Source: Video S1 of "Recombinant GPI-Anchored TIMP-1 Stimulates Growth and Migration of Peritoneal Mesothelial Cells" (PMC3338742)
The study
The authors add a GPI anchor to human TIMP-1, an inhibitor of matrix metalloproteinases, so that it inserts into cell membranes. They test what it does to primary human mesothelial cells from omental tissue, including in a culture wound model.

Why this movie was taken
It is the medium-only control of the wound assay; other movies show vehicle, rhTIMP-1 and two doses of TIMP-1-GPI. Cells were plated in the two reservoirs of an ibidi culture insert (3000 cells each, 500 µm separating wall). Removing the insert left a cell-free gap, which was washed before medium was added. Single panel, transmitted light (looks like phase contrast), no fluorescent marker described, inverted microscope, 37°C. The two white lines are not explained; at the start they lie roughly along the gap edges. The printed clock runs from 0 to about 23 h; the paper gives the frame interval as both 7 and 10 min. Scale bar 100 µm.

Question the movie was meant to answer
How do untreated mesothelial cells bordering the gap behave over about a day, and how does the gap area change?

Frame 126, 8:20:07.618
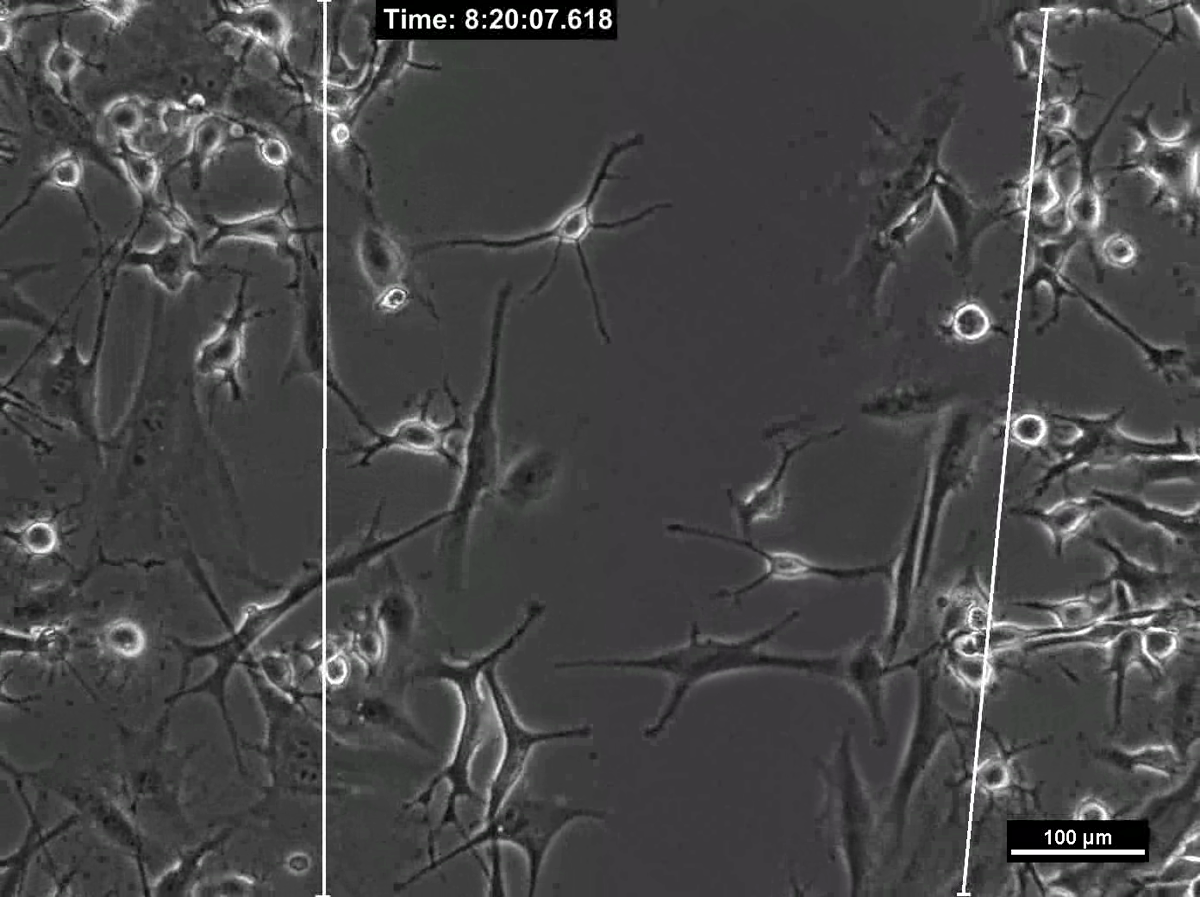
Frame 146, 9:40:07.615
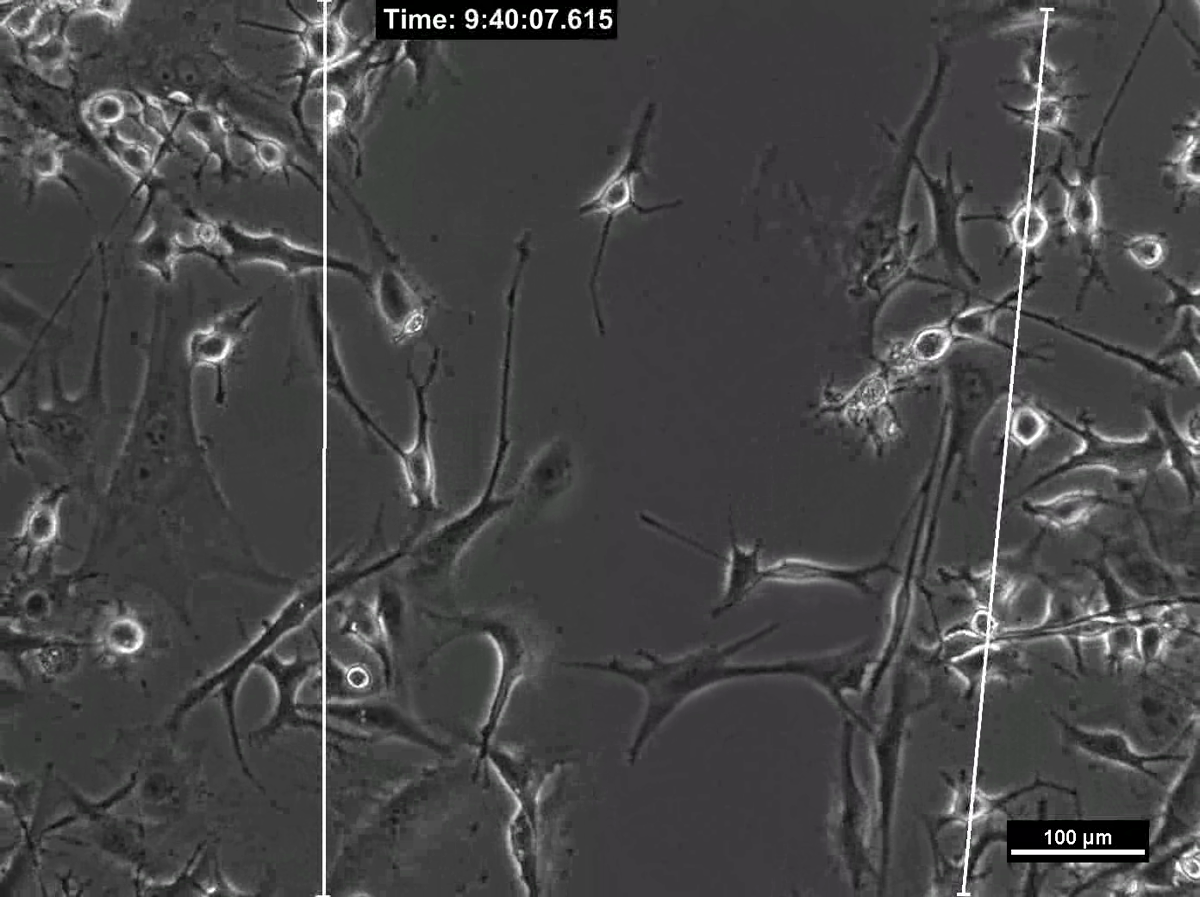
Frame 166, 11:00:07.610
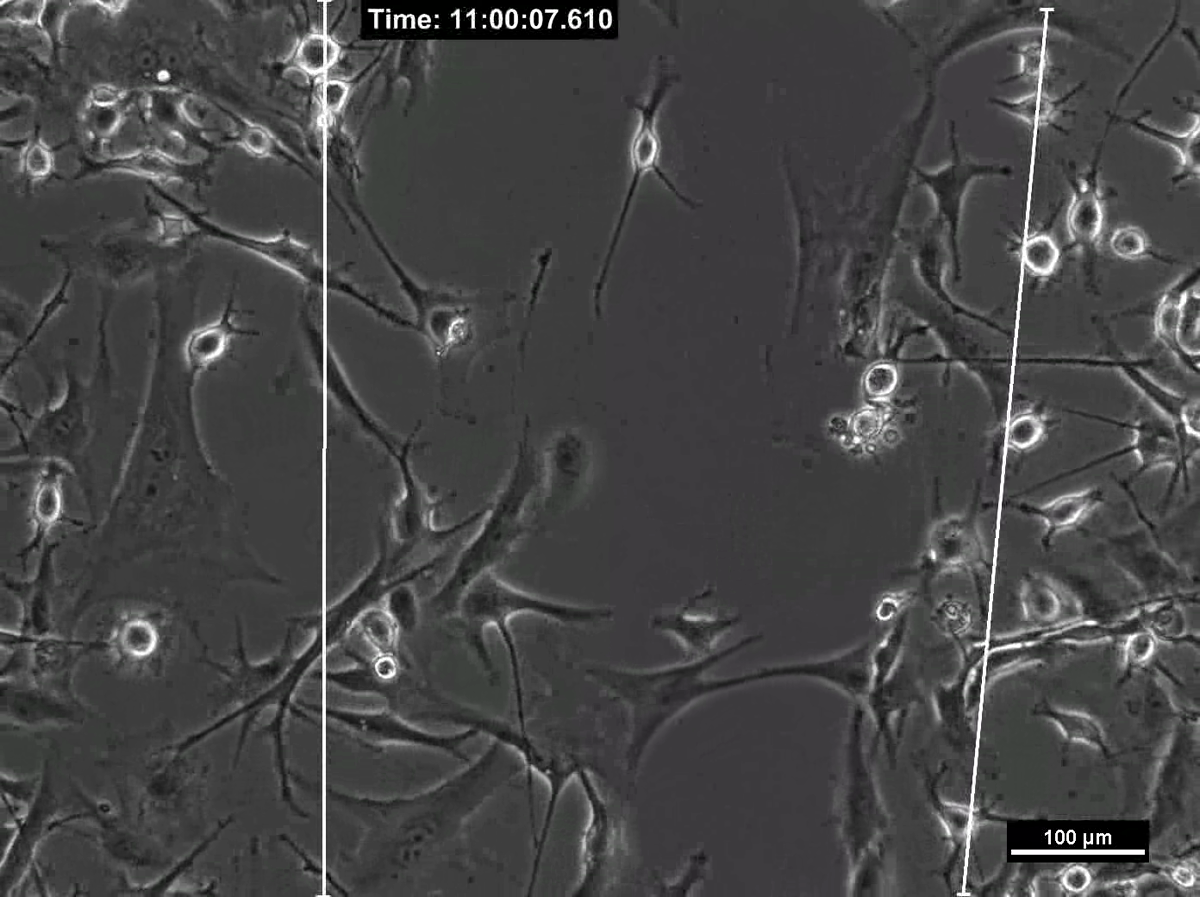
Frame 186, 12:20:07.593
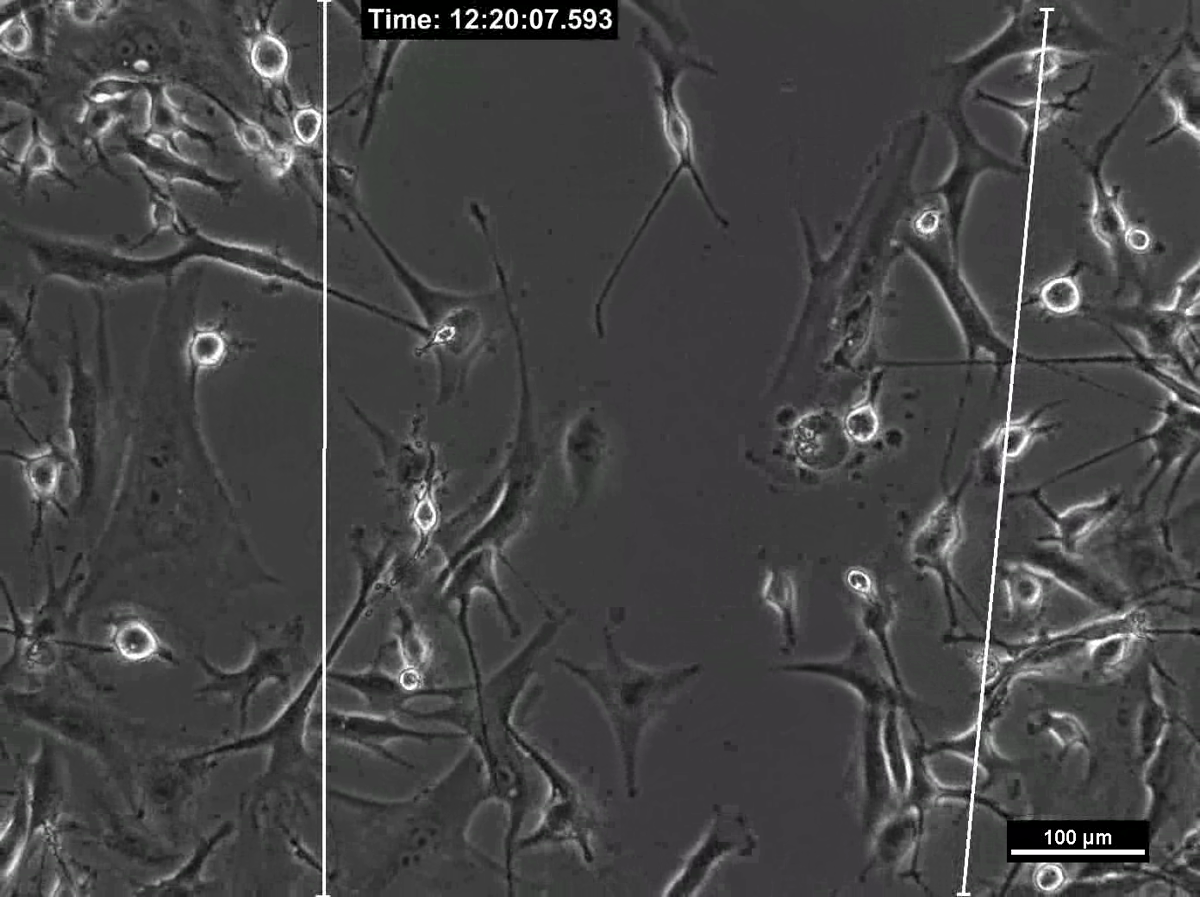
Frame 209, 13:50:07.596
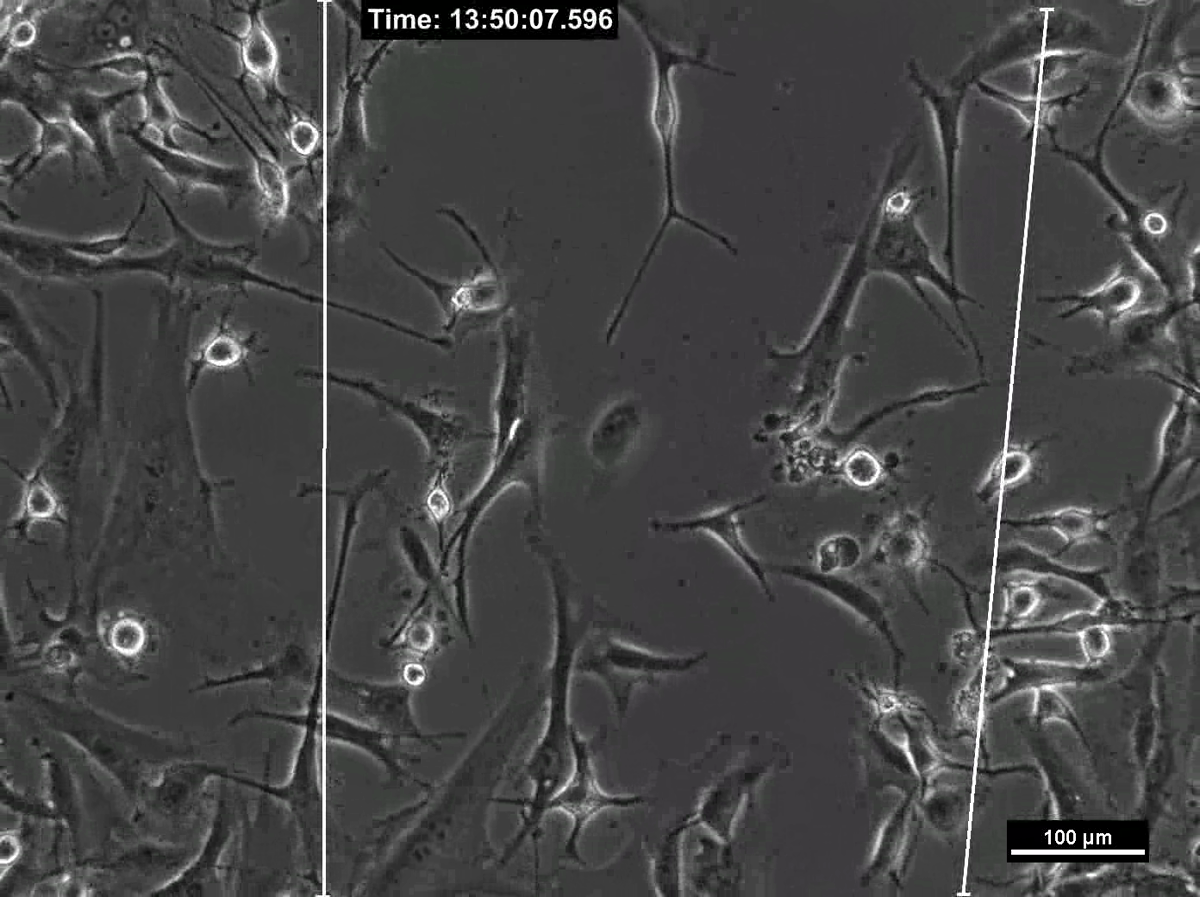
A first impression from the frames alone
A dying cell carries branched, beaded arms and leaves a ring of separate bodies. Frames: blebs sit on branched, beaded arms at about 9:20-10:20; the arms are mostly lost by 11:00, the body swells and loses its rim by 11:20, and several dark round bodies lie around it at 11:40-13:00. Inference: this resembles the beaded protrusions through which dying monocytes release fragments, and the ring may mark where arm fragments stayed. Failed re-spreading or a contaminating omental macrophage could also explain it.

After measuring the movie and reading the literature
Dying gap cells bleb, some growing beaded arms
A spread cell in the untreated culture suddenly rounds up and blebs, carries beaded arms for over an hour and then balloons, leaving a few dark bodies; of six blebbing cells followed in four of the paper's five movies, five ballooned, three had clearly beaded arms, and only this one left several dark bodies.

The tests that would name this death (annexin V, caspase reporter, impermeant dye, cell-type marker) cannot be run on transmitted-light movies. What follows is form and timing.

A spread cell in the gap of the untreated culture turns between 8:50 and 9:00 into a blebbing body. From 9:20 to 10:50 blebs sit on branched, beaded arms. Reach falls from 53 µm at 9:40 to 34 µm at 11:00; most earlier values merge with neighbours. At 11:20 it has ballooned and its brightness above background has dropped from 78 to 24 within one interval. It collapses at 12:40. Stored images repeat two or three times, but the stages span many distinct images.

The dark bodies are real: none in nine sampled images before lysis, three at 11:20 against 0.15 expected, about 10 µm wide. The count then falls to one or two under the same filter, and a looser filter already has hits at 11:10. The first reader suggested that they mark where arm fragments stayed. Bright blebs near the cell lose contrast by 11:10 and dark bodies follow nearby, so lysis of attached blebs fits better, but the links are by position and one needs a 47 px jump.

Six blebbing cells were followed in four of five movies. Five ballooned, after 100-140 min. Three had clearly beaded arms: this one, one in vehicle and one in lower-dose TIMP-1-GPI; the last did not balloon in three hours. Only this one had several dark bodies around it. Another cell ballooned without clear arms. None was found at the higher dose. One field per condition gives no treatment conclusion.

The best reading is apoptosis-like death with secondary necrosis, a published sequence. Whether the arms are active protrusions is open. The body moved off and then came back over the old cell site, which favours anchored strands or a death footprint more than I first allowed. A leukocyte is unlikely given the spread precursor and keratin-positive culture, but not excluded.

The source paper does not report this in the passages read; Figure 5, opened, plots only wound area. The nearest paper, PMC4490561, shows beaded protrusions in dying monocytes and not in three other lines. What remains new is beaded arms in three of six dying cells from primary mesothelial culture, two of which then lysed. This is a modest new case of a known kind.

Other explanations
(1) Arms are strands left by or anchored on the old cell site, as in the published death footprint, rather than active protrusions: about 35%, compatible with death. For: the body was at (893,333) at 9:00 but back at (874,391) by 9:40 and (872,406) by 10:10, the site of the flat cell at 8:50 (868,406) (hand-placed centres), so the arms lie largely over the old site; the S4 body also moves off and returns by eye, and later leaves beaded strands. Against: no long arms visible at 9:00, and they show branches with beads. My earlier statement that the arms lay away from the old outline was wrong. (2) Failed re-spreading then lysis: about 15%. For: the second S1 cell has thin dark processes for about an hour before ballooning. Against: no lamella seen. (3) Contaminating macrophage or monocyte: about 7%. For: beaded arms are best known in monocytes. Against: uniformly keratin-positive cultures, large spread precursor; no leukocyte-marker test found. (4) A dead cell floating in as the flat cell left: about 5%; not excluded at 10 min, but spread cells also vanish as blebbing bodies appear in S2, S3 and S4. (5) Compression or repeated-frame artefact: under 2%.

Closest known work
Nearest: PMC4490561 (passages opened). Same: beaded protrusions after blebbing in dying cells (THP-1, primary CD14+ monocytes). Differs: reported absent in SH-SY5Y, A431 and HeLa; beads are sheared off, not seen here. Left as new: clearly beaded arms in 3 of 6 followed dying cells of a primary omental mesothelial culture, 2 of which then ballooned. PMC12528690 (opened): footprint of death, retraction strands rounding into about 2 µm vesicles in A431, HUVEC, MEF and HeLa; may explain arms and S4 strands, though bodies here are about 10 µm. It says MEFs lack apoptopodia. PMC5216131 (opened): blebbing cells balloon through DFNA5/GSDME; same form, molecule untested here. PMC12401683 (opened): apoptotic bodies themselves lyse, in macrophages. PMC7210108 (opened): beaded apoptopodia in infected monocytes. PMC12384366 (opened): spikes and blebs on dying HeLa cells. PMC2409686 (title and opening only): mesothelial apoptosis induced by tumour cells.

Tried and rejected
Ring as marks of arm tips left in place: not supported (bodies follow the lysis, after the arms shortened), not strictly excluded at 10 min. Ring as a general feature: 1 of 6. Arms as a general feature: beaded in 3 of 6; S3 f173 has few, and the second S1 cell and S3 f233 have thin processes not clearly beaded. Texture search ranked this event first in S1 and the S4 event first in S4 and recovered the others, but most lower hits were edge or normal cells. S1 f170 (404,512) blebs and has radial arms; its close-up was mis-centred, so its fate is undetermined and it is outside the six. S1 f205 ballooned without clear arms, also outside the six, showing arms are not needed. S4 f215 was ambiguous. Treatment effect not tested: one field per condition.

